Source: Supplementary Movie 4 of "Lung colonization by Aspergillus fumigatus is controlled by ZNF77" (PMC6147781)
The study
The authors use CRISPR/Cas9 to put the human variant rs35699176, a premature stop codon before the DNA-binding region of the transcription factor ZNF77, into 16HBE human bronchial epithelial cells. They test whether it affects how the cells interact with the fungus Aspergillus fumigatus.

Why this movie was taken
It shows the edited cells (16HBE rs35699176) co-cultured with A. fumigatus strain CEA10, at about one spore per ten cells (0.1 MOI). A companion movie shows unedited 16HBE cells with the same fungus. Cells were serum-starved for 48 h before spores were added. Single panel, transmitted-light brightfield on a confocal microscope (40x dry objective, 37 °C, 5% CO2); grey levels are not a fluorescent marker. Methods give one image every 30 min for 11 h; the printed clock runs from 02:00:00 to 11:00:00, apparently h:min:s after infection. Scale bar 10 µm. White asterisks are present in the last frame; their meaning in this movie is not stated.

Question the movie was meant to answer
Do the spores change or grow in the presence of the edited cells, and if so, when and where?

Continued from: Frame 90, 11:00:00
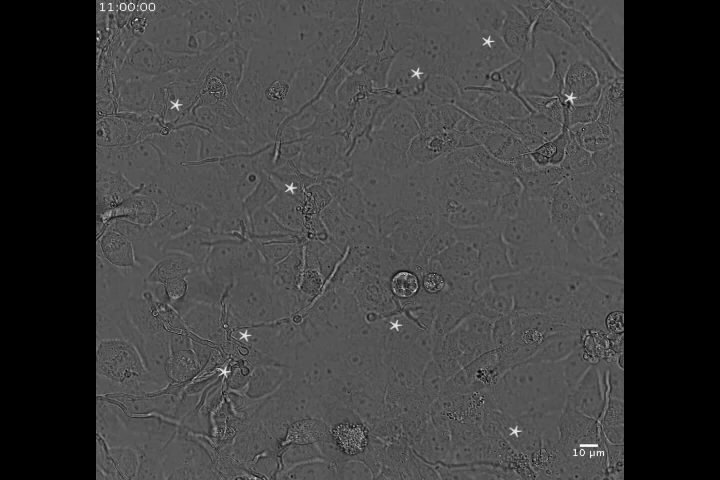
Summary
A dividing bronchial epithelium shares its surface with a mould that passes from compact spores to branching hyphae. Conidia about 3 µm wide at 02:00 began to swell by 03:30–04:00, one reaching about 6 by 4 µm. Teardrop shapes and a small projection marked the first emerging tubes at 04:30, clear tubes followed at 05:00, and by 06:30 most visible germlings, including the lower-left triplet, carried them. Tubes reached about 36 µm or more by 07:30. Afterwards some tips stalled while side branches took over. By 11:00 long, branched hyphae crossed much of the field, one gaining roughly 20 µm per half hour, a pace that probably needs sustained wall and membrane delivery to the tip. Some apparent growth came from hyphae entering focus, and at least two spores stayed round to the end.

The epithelial cells meanwhile rounded, showed metaphase-like bands, divided and re-spread, with a cluster of rounding around 06:00–06:30. Gaps opened by rounding largely closed afterwards. A few cells blebbed and fragmented, some before any visible germ tube. The sheet remained largely in place at 11:00, but brightfield cannot report junction integrity, cell viability or spore uptake.

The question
Yes: spores change and grow beside the edited cells. The movie answers when and where clearly, but not why. Swelling shows by 04:00, tubes begin to emerge at 04:30 and are clear at 05:00. Germination is widespread by 06:30, filaments are established by 07:30, and branching hyphae are extensive at 11:00. Growth starts at scattered spores across the field, many near asterisks, and is densest around the lower-left triplet. It is asynchronous. Hyphae overlie or border living cells, but inside versus outside cannot be resolved. In the companion movie of unedited cells, spores look round at 04:30, one or two taper at 05:00 and the first clear tubes appear at 05:30, so germination there looks about half an hour to an hour later. Other bronchial cells can restrain germination of conidia outside them (PMC6200801), so a weakened restraint is possible. But one field per cell line, sampled every 30 minutes, cannot show that the ZNF77 variant is the cause; replicates are needed.

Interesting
First, cells round and divide beside or beneath hyphae, so contact does not visibly block mitosis. I am fairly confident. Nuclear and tubulin reporters, with uninfected and unedited controls, would test whether infection or release from starvation alters division.

Second, two cells on the left stayed rounded for hours while others divided within about an hour. The mid-left one rounded at 07:00 and became two bodies only by 10:00; a lower-left one rounded at 06:00 and still showed a band at 09:00, after which its identity is unclear. This could mean a prolonged mitotic checkpoint, from fungal products, starvation, editing or imaging stress. Confidence is moderate for the delay and low for any cause, because of the 30-minute sampling. Imaging every few minutes with labelled chromosomes, in the same controls, would test it.

Third, folds fan out around the lower-left hyphae from 08:30 and persist at 11:00. They might be epithelial membrane wrapped around or pulled by hyphae, or fine branches. Confidence is low. Membrane and actin labels with a fungal wall stain applied before permeabilisation, viewed in confocal sections, would separate wrapping, uptake and branching.

